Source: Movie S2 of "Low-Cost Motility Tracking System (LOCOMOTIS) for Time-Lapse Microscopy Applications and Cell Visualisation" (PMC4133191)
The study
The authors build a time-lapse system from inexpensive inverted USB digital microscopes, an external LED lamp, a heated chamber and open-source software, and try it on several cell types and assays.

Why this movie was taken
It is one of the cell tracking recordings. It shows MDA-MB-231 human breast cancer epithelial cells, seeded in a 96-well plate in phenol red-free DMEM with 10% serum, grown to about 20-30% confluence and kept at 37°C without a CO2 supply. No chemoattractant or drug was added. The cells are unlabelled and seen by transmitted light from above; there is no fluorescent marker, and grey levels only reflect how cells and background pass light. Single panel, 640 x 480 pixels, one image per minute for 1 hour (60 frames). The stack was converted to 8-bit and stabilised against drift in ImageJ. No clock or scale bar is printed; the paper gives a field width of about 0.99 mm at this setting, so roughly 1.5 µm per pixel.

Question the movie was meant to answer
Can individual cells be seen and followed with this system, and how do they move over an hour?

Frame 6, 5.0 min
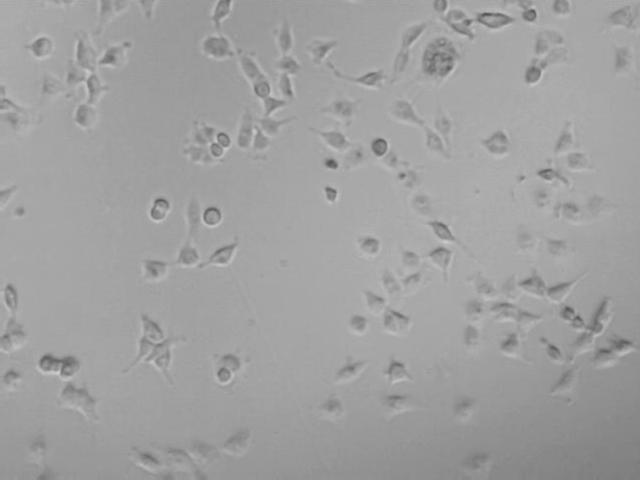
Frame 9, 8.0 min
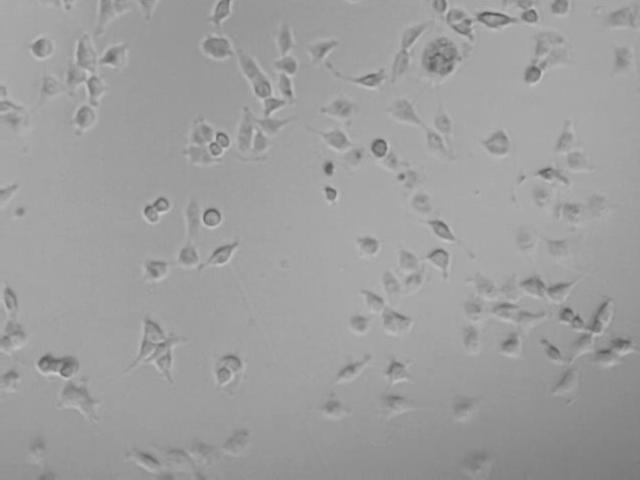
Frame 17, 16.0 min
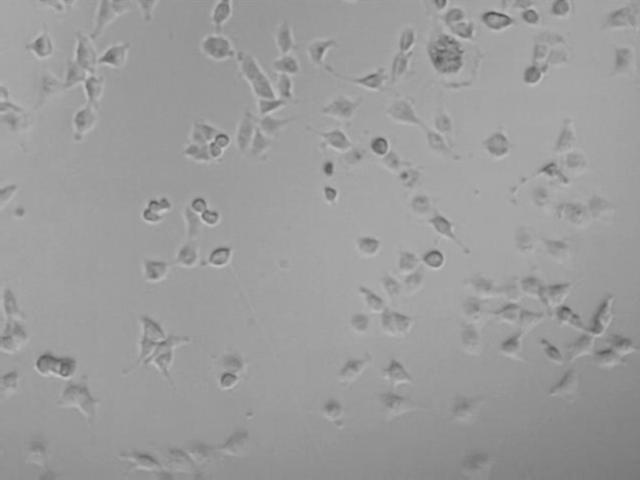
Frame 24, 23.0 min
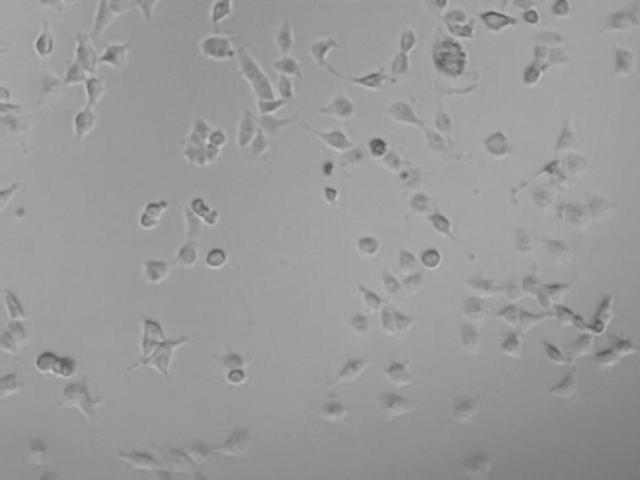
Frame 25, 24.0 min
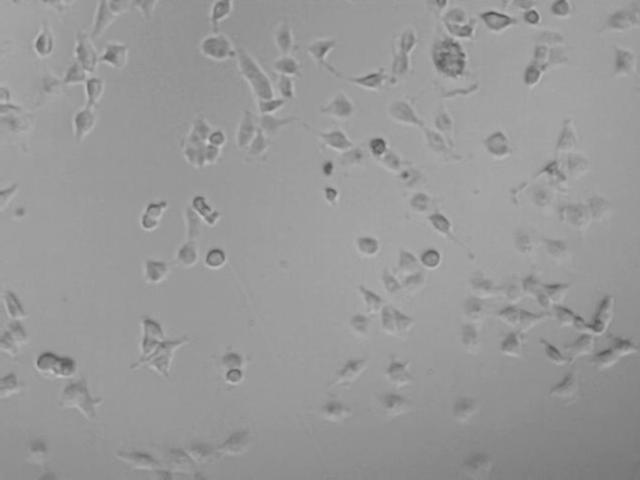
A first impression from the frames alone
Daughters touching spread neighbours re-attach sooner than isolated daughters in the same medium. In the frames, the central cluster's daughters flatten about 25 and 35 min after division, and the right-of-centre pair becomes a bow-tie by about 26 min. The left isolated pair stays compact for over 50 min. In the right isolated pair, only the daughter lying along a spread cell narrows, after about 40 min. All share one well, and a pair born at 32 min re-attaches before one born at 5 min, so progressive alkalinisation alone cannot explain the order. Cells with little E-cadherin are not expected to need neighbours for spreading. Inference: a neighbour's surface, deposited matrix or inherited adhesion sites may seed re-adhesion. The slow pairs were also already round at the start, so they may have been poorly attached from the outset.

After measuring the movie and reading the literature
Neighbour contact does not explain which daughters flatten first
In one hour-long film of breast cancer cells, the ten daughters of five divisions flattened at very different times, but those touching a spread neighbour were not detectably faster, and in the clearest pair the daughter away from the neighbour went first.

A dividing cell must flatten onto the dish again. The first reader saw daughters do this at different speeds and linked speed to touching a spread neighbour. The spread in timing is real; the link is not supported by these ten daughters.

What went against the claim comes first. My initial score gave each left-hand pair one value, and that value follows its slower daughter. Scored separately and corrected for fading focus, daughters touching neighbours fell below 0.8 of their starting rim contrast at 20 min and 38-40 min in the cluster; two more never did in the 20-28 min available. Daughters away from neighbours did so at 16-22 min, 39 min and 17 min, with one not by 20 min. The right 'isolated' pair, at 37 and 41 min, actually divides beside a spread cell. An exact comparison of all ten daughters gave one-sided p of 0.37-0.95 for contact being faster, whichever way the ambiguous right pair was labelled. With ten daughters, non-blind labels and paired sisters, a modest effect could still be missed.

The best-controlled comparison is inside one pair. In the right-of-centre pair the free daughter fans out first; its contacting sister is still near its starting rim contrast at 25 min. That is one pair. The fifth pair did not decide it before the film ended.

Some measurements favour the reader. At a stricter level the upper cluster daughter, at 28-33 min, beats both isolated left daughters, at 40-45 min; the early left dip overlaps blebbing and may not be true spreading. One right-pair daughter narrows first along its neighbour.

The scratch movies cannot repeat the test, since they lack isolated daughters. In one, three divisions among neighbours ranged from one daughter flattening in about five frames to two pairs compact for over forty.

The cause is untested. Loose attachment suits the right pair, which swings through 186 degrees and is late, and the steady right-of-centre pair with its early daughter. It does not suit the fifth pair, steadiest of all yet not flat by 20 min, nor the slow sister in the right-of-centre pair. Slightly larger mother drift in the left and right pairs leans towards loose attachment but rests on four cells.

The nearest opened paper times respreading along retraction fibres in MCF10A cells. The source-paper text searched and figures opened show velocity and gap closure, not divisions. What remains is ordinary variation.

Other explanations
1) Contact or neighbour-laid matrix speeds re-adhesion (first reader): about 8%. For: cluster upper early at 0.7; one right-pair daughter narrows along its neighbour. Against: 4 log-rank settings with no support, right-of-centre order, right pair late beside a spread cell.
2) Slow pairs poorly attached from the outset: about 15%, overlapping loose hold. Both mothers were round at frame 1, but the 2 mothers seen rounding also stayed round about 15-20 min. Mother drift 0.78 and 1.02 against 0.64 and 0.66 um/min leans slightly to this rival; n=4, and anaphase elongation is included.
3) Alkalinisation as sole cause: under 5%; order of birth and order of flattening disagree. Not tested with CO2.
4) Focus fade: explains part. Correction moves cluster lower from 21 to 38-40 min, removing one of the two 'fast contacting' cluster daughters at the 0.8 level. It cannot explain sisters 20 px apart.

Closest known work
Nearest opened: PMC7614879 (passages). Same: bright-field timing of post-mitotic respreading; daughters respread along retraction fibres into the mother's footprint. Differs: MCF10A with inducible Ras, which speeds respreading; contact is not tested as a cause of timing in passages read. Left as new: nothing established, only ten uncontrolled timings in MDA-MB-231.
PMC10104879 (passages): mitotic cells weaken matrix adhesion and strengthen cell-cell adhesion, mainly HeLa force spectroscopy; no respreading time against contact in passages read.
PMC6122981 (passages): adhesion disassembly before mitosis; not daughter timing.
PMC4910015, PMC4949487, PMC4571092: search openings only, not opened. Searches 21 and 36 gave no contact-dependent respreading among listed titles.

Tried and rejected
Whole-pair rim score: follows the slower sister, replaced by daughter-level scoring. Uncorrected cluster-lower time of 21 min: focus-sensitive. Footprint area and aspect ratio: unstable when cells pale. Cluster swing: contaminated by other cells. Sixth division near frame 57: too late. Needed but impossible here: blind contact labels, more wells, adhesion reporters, CO2 control.

